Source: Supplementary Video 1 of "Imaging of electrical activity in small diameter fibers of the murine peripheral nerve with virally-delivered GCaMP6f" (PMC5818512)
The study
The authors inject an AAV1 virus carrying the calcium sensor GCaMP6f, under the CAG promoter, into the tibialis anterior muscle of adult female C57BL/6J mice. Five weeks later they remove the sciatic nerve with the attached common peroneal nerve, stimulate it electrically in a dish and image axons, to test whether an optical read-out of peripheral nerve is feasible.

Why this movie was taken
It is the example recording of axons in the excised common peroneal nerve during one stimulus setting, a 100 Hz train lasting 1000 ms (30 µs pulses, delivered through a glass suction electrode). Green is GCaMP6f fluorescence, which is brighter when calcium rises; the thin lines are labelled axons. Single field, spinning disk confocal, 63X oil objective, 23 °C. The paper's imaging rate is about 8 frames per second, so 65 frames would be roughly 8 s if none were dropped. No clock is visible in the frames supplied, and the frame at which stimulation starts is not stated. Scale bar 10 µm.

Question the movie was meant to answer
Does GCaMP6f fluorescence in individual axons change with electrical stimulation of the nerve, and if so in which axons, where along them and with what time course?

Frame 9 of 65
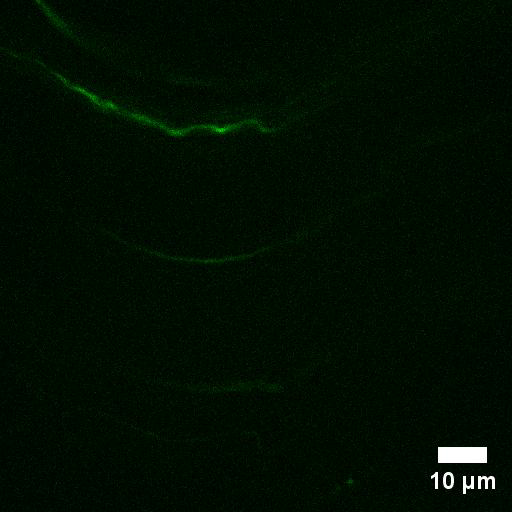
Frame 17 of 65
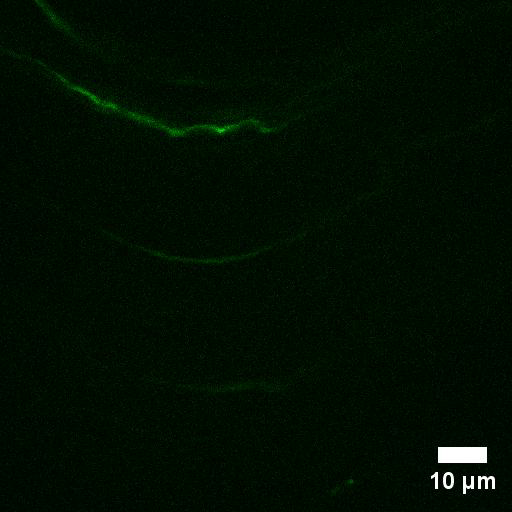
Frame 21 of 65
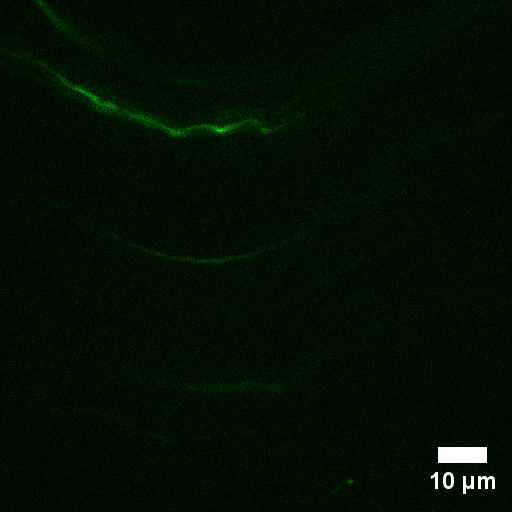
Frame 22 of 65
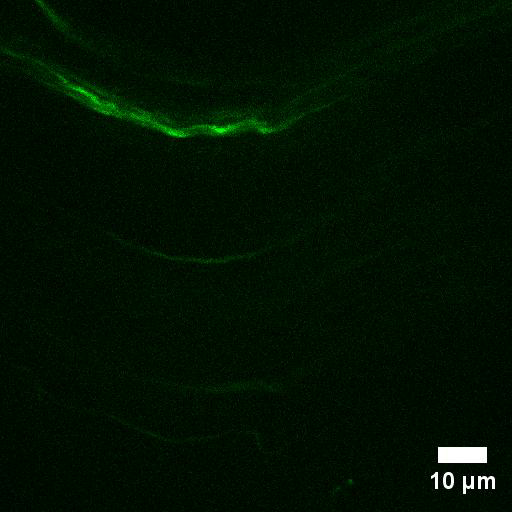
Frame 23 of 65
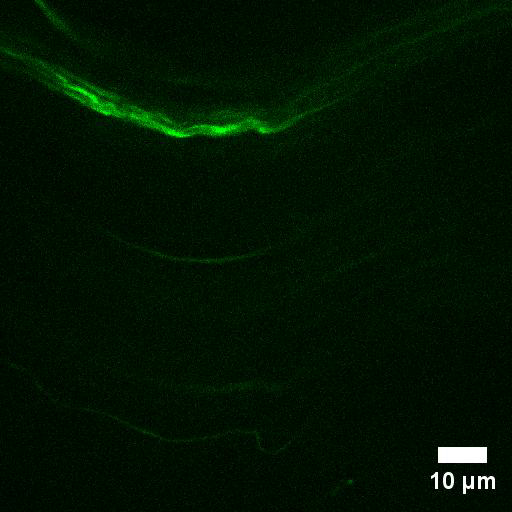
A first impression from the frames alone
Small solitary calcium events of about half a second in one axon that is invisible at rest. The lowest axon becomes faintly traceable at about frames 8-12 and again at about frames 56-59, with no axon above it rising. Both events cover much of its visible course and are about a tenth of its evoked peak or less. Their abrupt start and short fade fit a brief calcium entry seen through GCaMP6f. If they are spontaneous spikes, this axon reports very few spikes, perhaps one, without averaging, which matters for an optical read-out. They could come from injury discharge at the cut ends, ongoing activity in a small afferent, or local calcium entry. Two events cannot show a rhythm. Spikes were not recorded.

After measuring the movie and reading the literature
One nerve fibre flickers without being stimulated
In a piece of mouse nerve kept in a dish, one thin fibre too dim to see at rest brightens weakly and briefly along most of its visible length twice, once before the electrical stimulus and once about three seconds after it, possibly because it fired a few impulses unprompted, though no impulses were recorded.

No unstimulated recording, tetrodotoxin test or spike recording exists here, and the paper has no second movie. What follows is two events in one axon.

The lowest axon, labelled 0.74 µm in Supplementary Fig. S2a, cannot be seen at rest, lights up during the 100 Hz train and vanishes again. It also brightens faintly at frames 8-12 and 56-59. Those flickers are real: peaks of 1.72 and 3.15 units against baseline scatter of 0.25 and an evoked peak near 22. No 4-frame excursion on 72 shifted dummy paths exceeds 0.40; the axon gives 1.16 and 2.13. A blind whole-field scan ranks it first in both periods, though bundle hits come close behind. It rises above z 3 in 6 of 8 segments in event 1 and 7 of 8 in event 2. Image shift is at most about 0.15 pixel and resting neighbours do not brighten.

Decay is like the evoked response. Sizes are 8% and 14% of the evoked peak. The paper's average curve would make that fewer than five stimuli; the axon's own onset slope suggests four to thirteen. Event 1 climbs over about three frames. 'Perhaps one spike' is therefore not favoured.

A stray pulse acting on the whole nerve is unlikely: the bundle should have risen about 5 and 9 units and rose about 0.6 and 0.7. Event 1 precedes the train, so after-discharge from this train cannot explain both.

Some results count against propagated spikes. The left three segments rise less in both events even as a fraction of their own evoked peaks, which would suit local calcium entry, or dim segments with a non-linear display. Frames 4-6 dip slightly below the dummies, but event 1 survives without them. Of eight other paths, only two were sensitive enough to show a proportionate event both times, so how unusual this axon is cannot be said.

I favour brief unstimulated firing (about 65%) over local calcium entry (about 22%). Cut-end injury as the cause is a guess.

The paper neither describes nor plots these events (Figs 1-4; supplement). Its F0 window of 15 pre-stimulus points would include event 1, a small practical caution.

The nearest paper opened, on stretched mouse colon, already shows unstimulated, tetrodotoxin-sensitive transients along single afferent axons; acute nerve transection quickly starts C-neuron firing. What is left as new is modest: seeing it unaveraged, with a virally delivered sensor, in one axon of an excised nerve trunk.

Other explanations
1. Calcium entry or release without propagated spikes (about 22%). For: proportionally weaker rise on the left in both events; injured axons take up calcium. Against: near-simultaneous rise over most of the visible ~80 µm and return to baseline within about a second. Needs tetrodotoxin; cannot be run.
2. Stray stimulator pulse (about 4%). If it drove the bundle to the same fraction of its peak, the bundle would rise about 5 and 9 units; it rose 0.62±0.30 and 0.67±0.56. Does not exclude a pulse reaching only this axon; voltage was the minimum to elicit a change.
3. Firing evoked by the 488 nm laser (about 4%). Constant light, two isolated events; untested.
4. Focus or lateral movement (about 2%). Shift at most ~0.15 px, resting neighbours do not brighten. Focus was judged only from neighbours.
5. Noise, compression or chosen path (under 1%).
Within the spike reading, after-discharge: event 2 could follow this train, event 1 cannot, but earlier trials (averages of six were recorded) may have primed the axon; open.

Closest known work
Nearest: PMC3791392 (opened). Fluo-4 imaging of spinal afferent axons in excised mouse colon: brief calcium transients appear simultaneously along single axons without electrical stimulation, mean interval 2.8 s, abolished by tetrodotoxin, with a time course like single-pulse responses. Differs: stretch-driven, none in slack tissue, gut endings, dye. Left as new: two unstimulated, unaveraged events in one axon of an excised nerve trunk with a virally delivered sensor.
PMC6529466 (passages): L5 spinal nerve transection made 14 of 17 uninjured L4 C neurons fire within minutes; also GCaMP6s. Differs: cell bodies, in vivo, neighbouring uninjured ganglion.
PMC3163195 (passages): cites ectopic discharge in axotomised fibres, chronic, electrical.
PMC5516017 (passages): single action potentials seen optically at nodes in mouse nerve, evoked; dye.
PMC4889576 (word search): evoked axonal calcium; only 'spontaneous' hit is a reference title.
PMC6205974 (word search): no match for 'spontaneous'.
PMC13336950 (passages): in vivo nerve window; no spontaneous transients in the passages found.

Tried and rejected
Noise or chosen path: 72 dummy paths, blind scan, per-segment dummies (44 per segment). Motion and focus: registration and neighbours. Stray pulse to the whole nerve: bundle response. Duplicated frames: none. Baseline choice: event 1 stands without frames 1-6. Events in other axons: none convincing, but only 2 of 8 paths were sensitive enough for both events. Off-axon scan hits on the bundle are attributed (inference) to shot noise before and imperfect decay removal after the train. Direction of travel not resolvable at ~8 Hz. Spike count not fixed: two calibrations disagree.

